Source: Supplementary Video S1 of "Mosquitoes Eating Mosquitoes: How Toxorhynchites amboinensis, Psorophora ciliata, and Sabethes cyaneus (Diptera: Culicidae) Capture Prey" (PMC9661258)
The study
The authors use high-speed filming through macro lenses or a microscope to compare how the aquatic larvae of three predatory mosquito species strike at and hold other mosquito larvae. Sabethes cyaneus is a facultative predator that can also live on other food.

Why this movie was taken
It is one of the Sa. cyaneus strike recordings. The printed label says a third-instar (L3) Sabethes on L3 Aedes, 2142 frames per second, 0.5x (probably magnification, but not explained). The methods instead give fourth-instar predators and 2,531 or 4,352 fps. Prey were free-swimming Ae. albopictus or Ae. aegypti; which one is not stated here. Larvae are unstained, in water, in a single panel. In the paper's similar stills the predator has a light body trunk and the prey a dark one. Filming was from the side or from underneath; the view here is not stated. There is no scale bar or clock, and many file frames are duplicates.

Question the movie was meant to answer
How does the Sabethes larva move its body and head parts during a strike, and what happens to the prey?

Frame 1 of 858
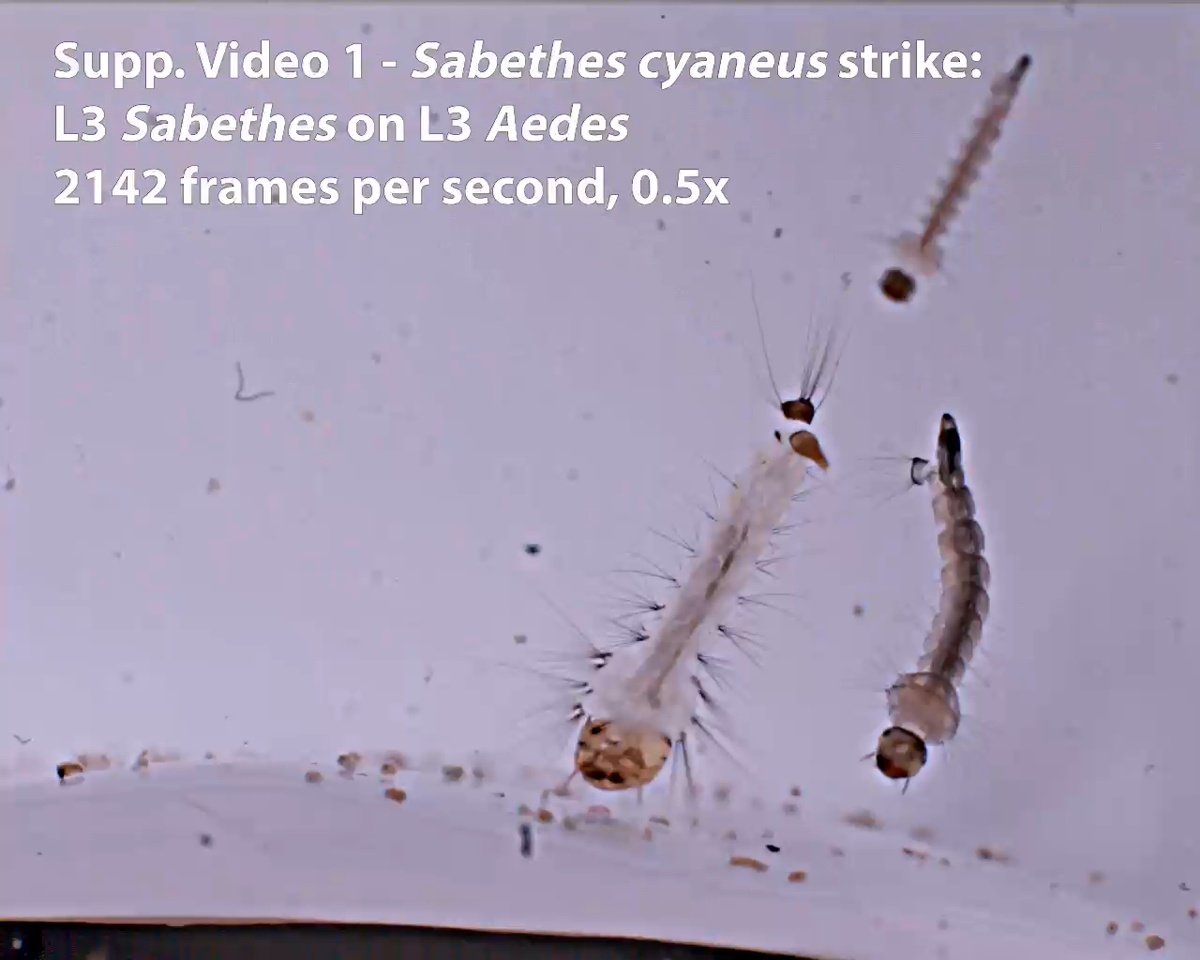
A predatory Sabethes larva rests beside its potential prey, before any strike is visible. The pale, bristly, broad-headed larva is most likely the Sabethes. The two darker-trunked larvae are probably Aedes, one alongside and the other beyond its tail.

Each larva moves a soft, segmented abdomen, in which muscles work against pressurised body fluid, and carries a hard head capsule with brushes, mandibles and maxillae. At the tail lie the breathing siphon and the anal segment with its long setae. The Sabethes siphon is amber and tapered and stands out to the prey's side; it looks short, but it may be tipped toward or away from the viewer, so its true length cannot be read here. The nearer Aedes has a dark siphon. The predator's setae probably sense water movement and resist drag, though the frame cannot show this.

Obligate predators such as Toxorhynchites are thought to strike by thrusting the head forward. Sabethes can live on other food, so the movie asks whether it captures prey differently.

For now the predator's body is nearly straight, its head near the debris-strewn surface. The nearer Aedes is gently curved, also head-down, and shows no sign of contact or alarm. It lies beside the predator's trunk and siphon rather than in front of its mouth, so a purely forward lunge would miss it.

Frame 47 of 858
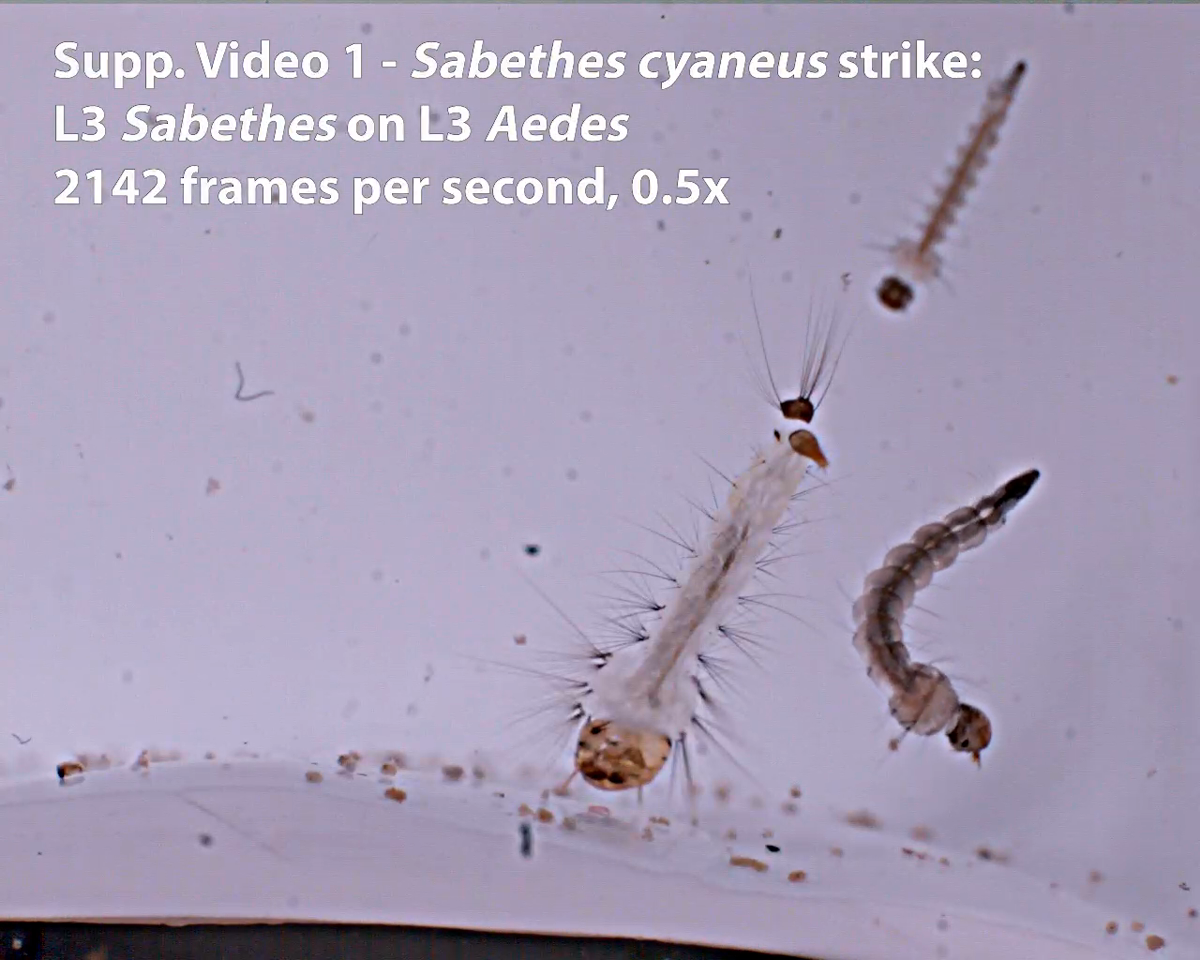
The nearer Aedes has begun to wriggle, while the Sabethes still holds its posture, so the first mover is the prey. The Aedes straightens its original curve and bends the opposite way. Its head turns away from the predator first, the bend then deepens through the thorax and front abdomen, and the tail and siphon swing away last and fastest. Muscles along the flank away from the predator are probably shortening against the pressurised body fluid while those opposite are stretched. The anal segment, earlier visible beside the siphon, disappears from view, so the body may also be rolling.

This resembles the side-to-side stroke mosquito larvae use to swim. It could be routine swimming or an early escape, but no contact or predator movement precedes it.

The stroke carries the Aedes's mid-body closer to the predator's lateral setae. The water it displaces could be the cue that triggers a strike, though the Sabethes has not visibly responded.

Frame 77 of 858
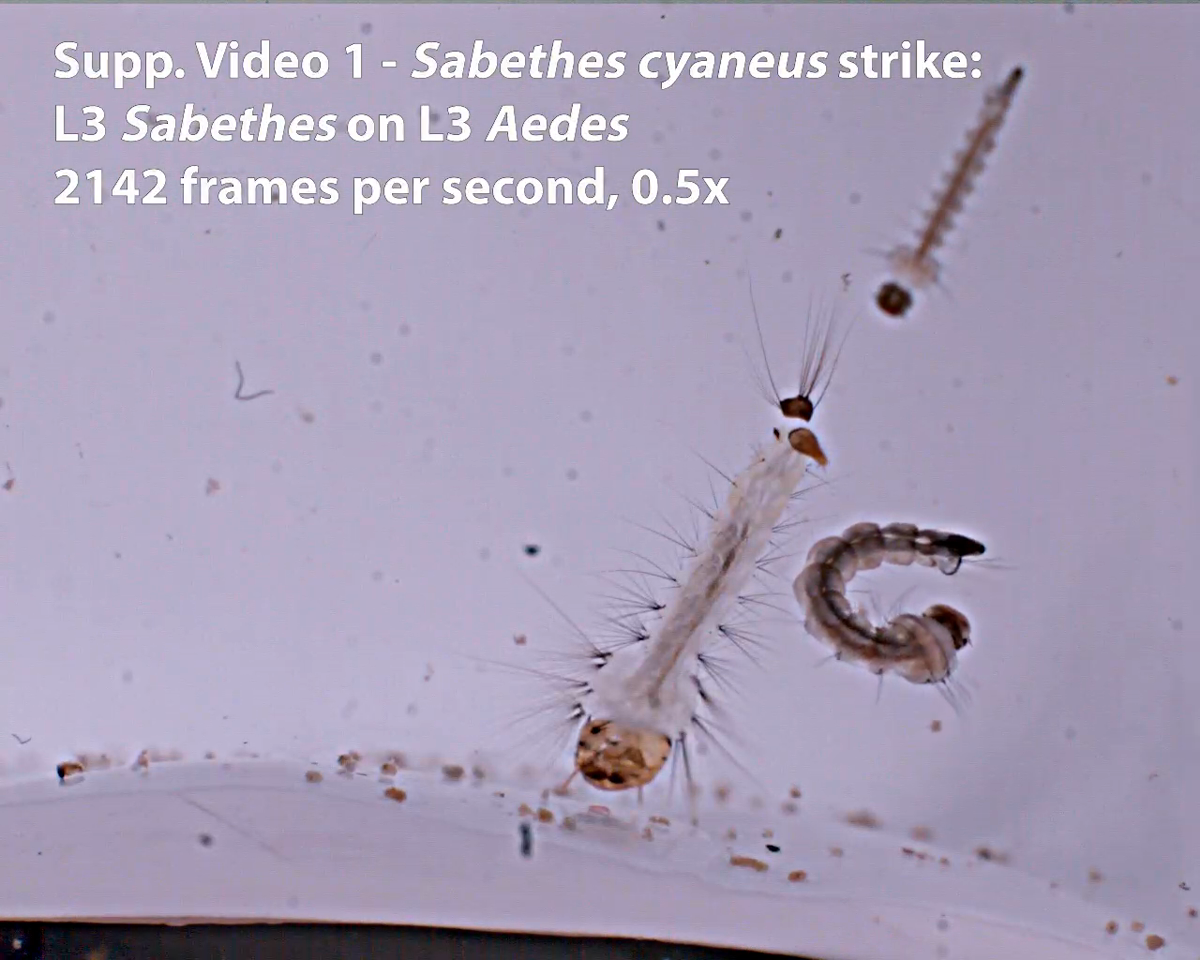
The Aedes deepens its bending stroke, closing from an open arc into a C, while the Sabethes still holds its head, trunk and siphon motionless. The prey's head and tail now swing toward each other, and its mid-body bulges steadily toward the predator's flank. That bulge is probably recoil: with no surface to push on, pulling both ends one way drives the middle the other way through the water. Muscles along the concave side are probably still shortening.

The prey's anal segment comes back into view on the inside of the curl, below the siphon, and its setae follow. This strengthens the suggestion that the body rolls or twists as it bends.

The stroke brings the prey's flank to about the tips of the predator's lateral setae, although depth is unclear and touch cannot be confirmed. A mechanical cue is therefore more plausible now, but the predator shows no response, so the prey's curl precedes any visible strike.

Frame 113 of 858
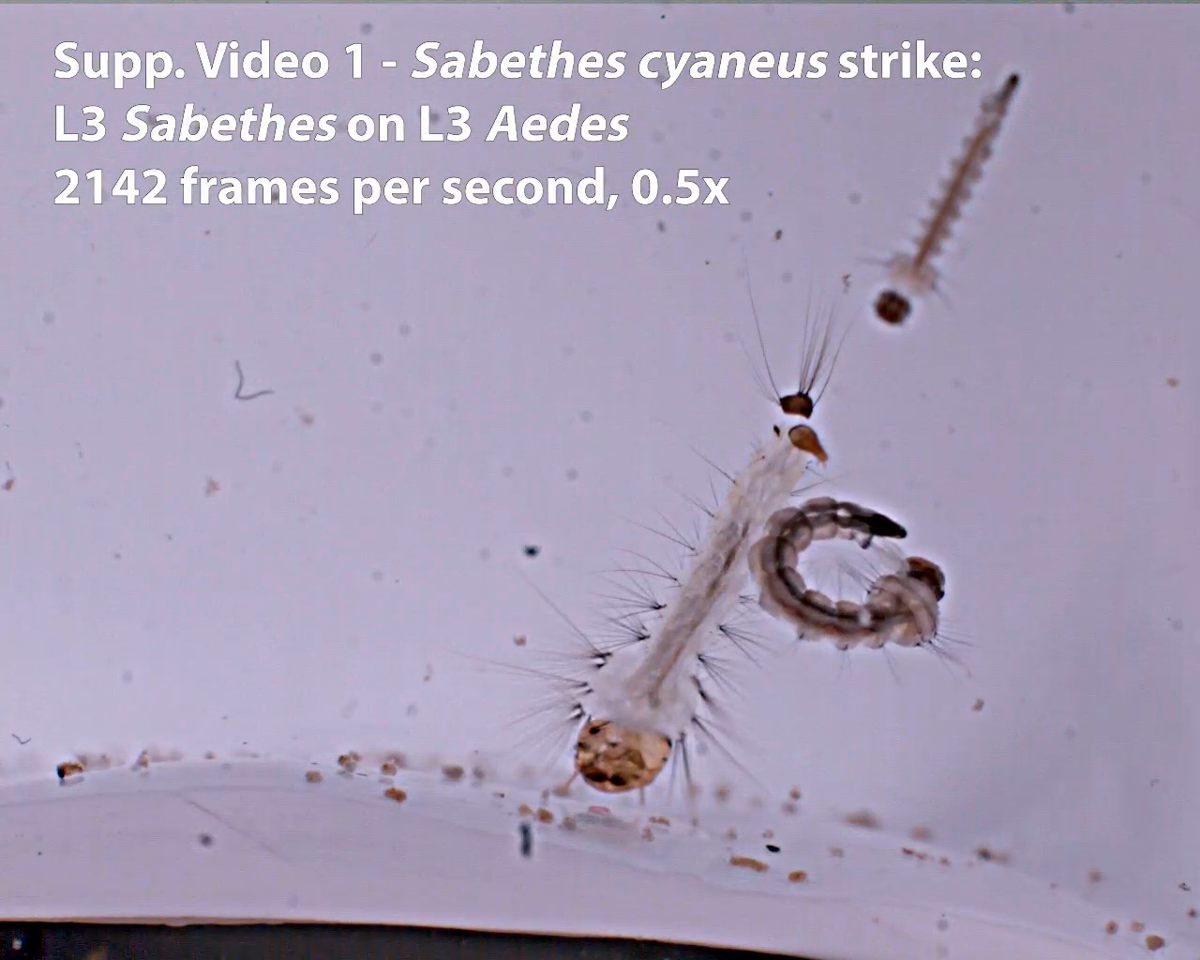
The Aedes carries its curl almost to a closed loop, and the whole body travels toward the predator's flank and rear. The tail and siphon keep sweeping in until the siphon tip lies beside the head. The middle no longer just bulges. Head, tail and loop all shift together, so the stroke is now displacing the animal, probably through momentum and the water it pushes aside.

Late in the interval the prey's head stops facing into the loop and begins to tip outward while the rear body is still curled. The reverse bend may be starting at the head, as the earlier one did.

The prey's outer flank now lies among the predator's lateral setae and nearly meets its trunk in projection. Touch or strong water movement is likely, though depth remains uncertain. The Sabethes still keeps its trunk and siphon nearly motionless. Its head may be starting a barely detectable tilt at the very end, which would fit disturbance of the setae, but no strike has begun.

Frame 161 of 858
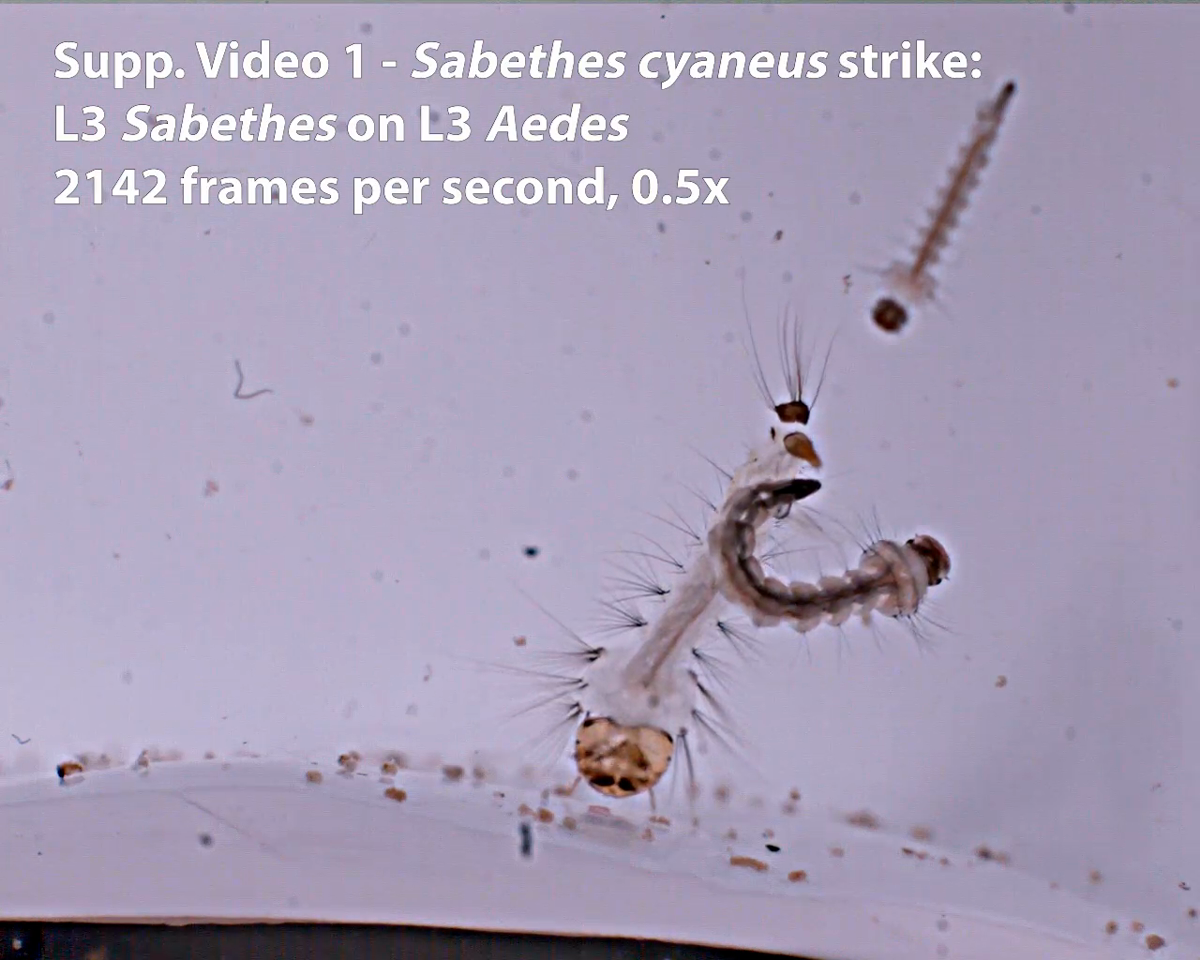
The Sabethes gives its first clear response as the Aedes comes to lie across its trunk. Its head capsule rolls and tilts progressively, bringing paired dark tips, probably mouthparts, into clearer view at the front. Its thorax shifts slightly away from the prey, and its tail, which had been drifting away from the head, reverses near frame 131 and draws headward at a growing pace. The distant larva keeps its steady drift through the same period, so water flow does not explain the reversal. The prey may be pushing the trunk aside, but a push there would not roll the head, so this is probably the start of a muscular response. The predator has not curled or seized the prey.

The Aedes meanwhile unrolls its curl from the front, so the reverse bend suggested earlier is confirmed and again starts at the head. The head tips outward and the thorax and front abdomen straighten, while the rear abdomen stays hooked. Muscles on the former convex side of the front segments are probably now shortening, with the wave yet to reach the tail. Because the head stays nearly in place as the front extends, the hooked rear and siphon are carried across the predator's rear trunk, close to its siphon. Touch is likely but unproven, since the overlap could be in depth, yet the timing fits a touch or water-movement trigger.

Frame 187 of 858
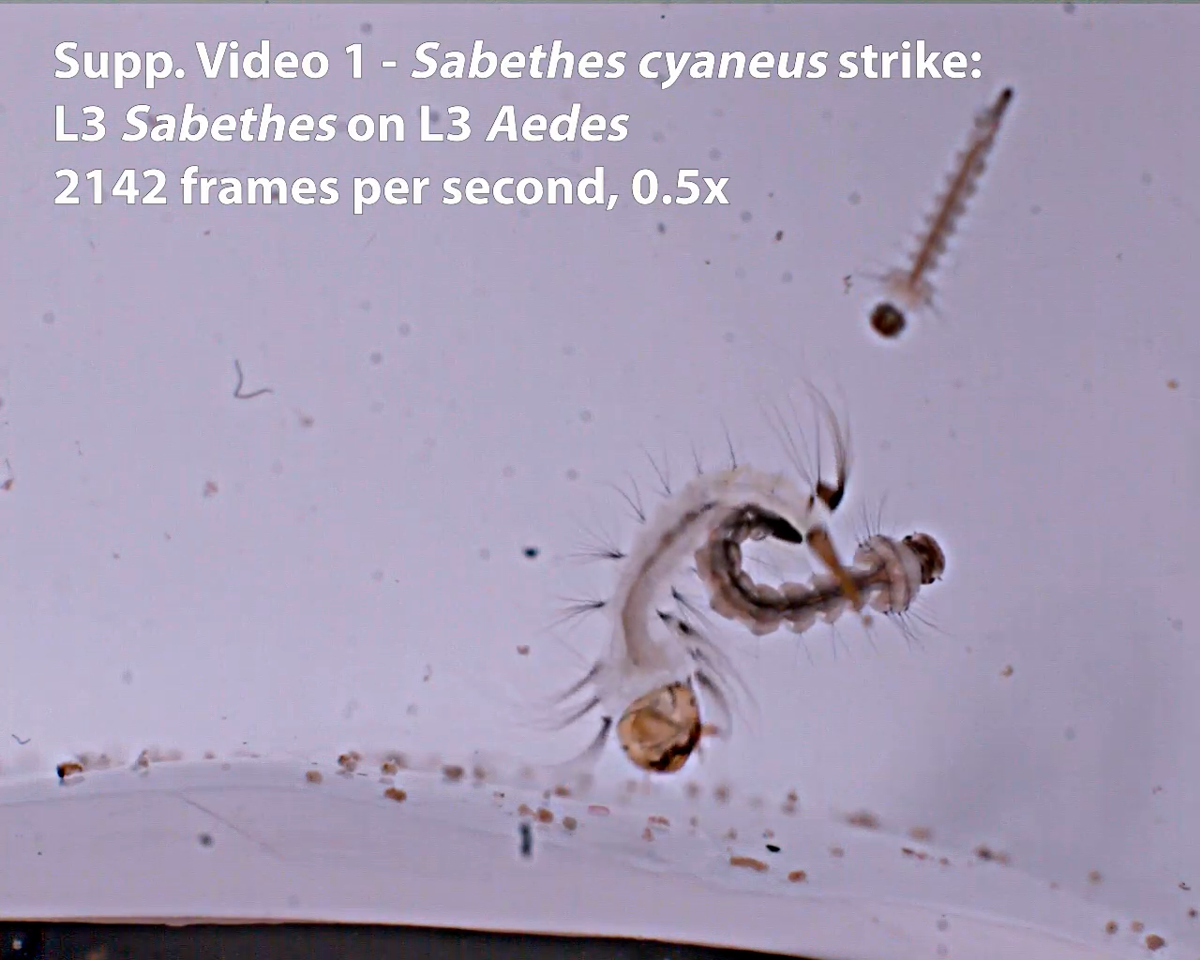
The Sabethes launches its strike, curling its whole body around the Aedes instead of lunging headfirst. The slow head tilt and headward tail movement already under way carry on. Then the siphon pivots, swinging into the plane of view so that its apparent length more than doubles, and points at the prey. The trunk arches abruptly just after the siphon starts to swing, and the head turns its mouthparts toward the prey last. The response thus builds slowly before the fast curl is released.

Muscles along the prey-side flank are probably contracting together, using the pressurised trunk as a flexible skeleton and drawing both ends inward. The anal setae stream behind the moving tail, showing strong drag. A stout projection, separate from a thinner one beside it, stands out from the mouth side of the head as it turns; it is probably a maxilla opening.

The siphon sweeps across the prey's front abdomen, just behind the thorax. It could be starting to hook the prey toward the mouth, but overlap does not prove contact. The Aedes barely moves its head, yet its hooked tail is carried inward, probably by the predator's body or displaced water. It shows no clear escape stroke, and no mouthpart grip is visible.

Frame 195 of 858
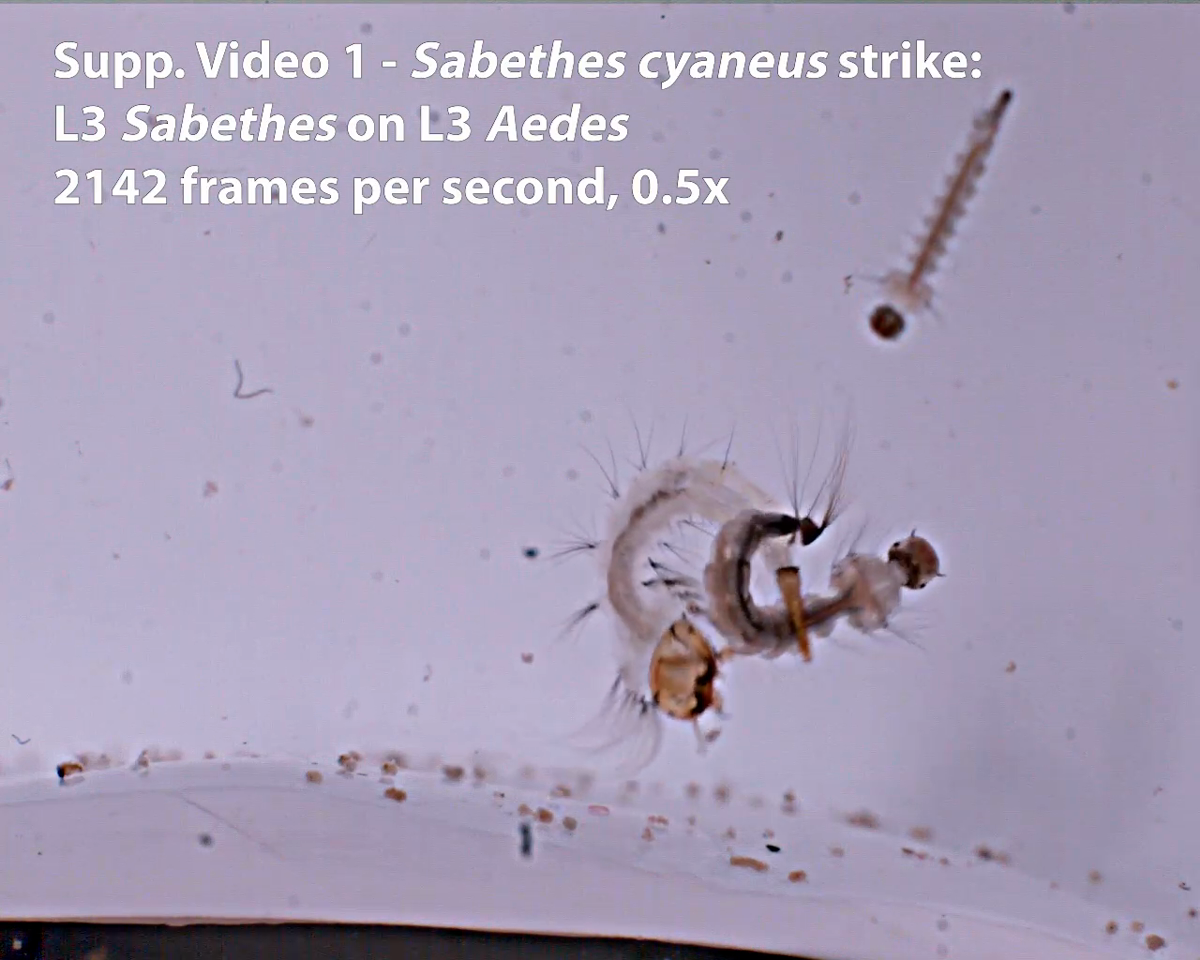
The Sabethes tightens its curl into a pincer, bringing head and siphon together around the Aedes's abdomen. The head now makes the larger movement: the front trunk bends and the capsule swings up and inward while turning, its long thoracic setae trailing behind against the water. An amber projection on the head, probably a maxilla, closes the gap until it nearly meets the prey's flank, but a grip is not yet clear.

The siphon sweeps toward the head from the other side, sliding rearward along the prey from just behind the thorax toward mid-abdomen. The prey's abdomen shifts the same way, toward the mouth, while its head stays almost in place and its thorax stretches out between them. This strengthens the idea that the siphon pushes the prey in, though displaced water may contribute.

The Aedes's head and thorax change profile, suggesting the front body rolls. This could be passive twisting or its own effort, but the body does not escape the closing loop.

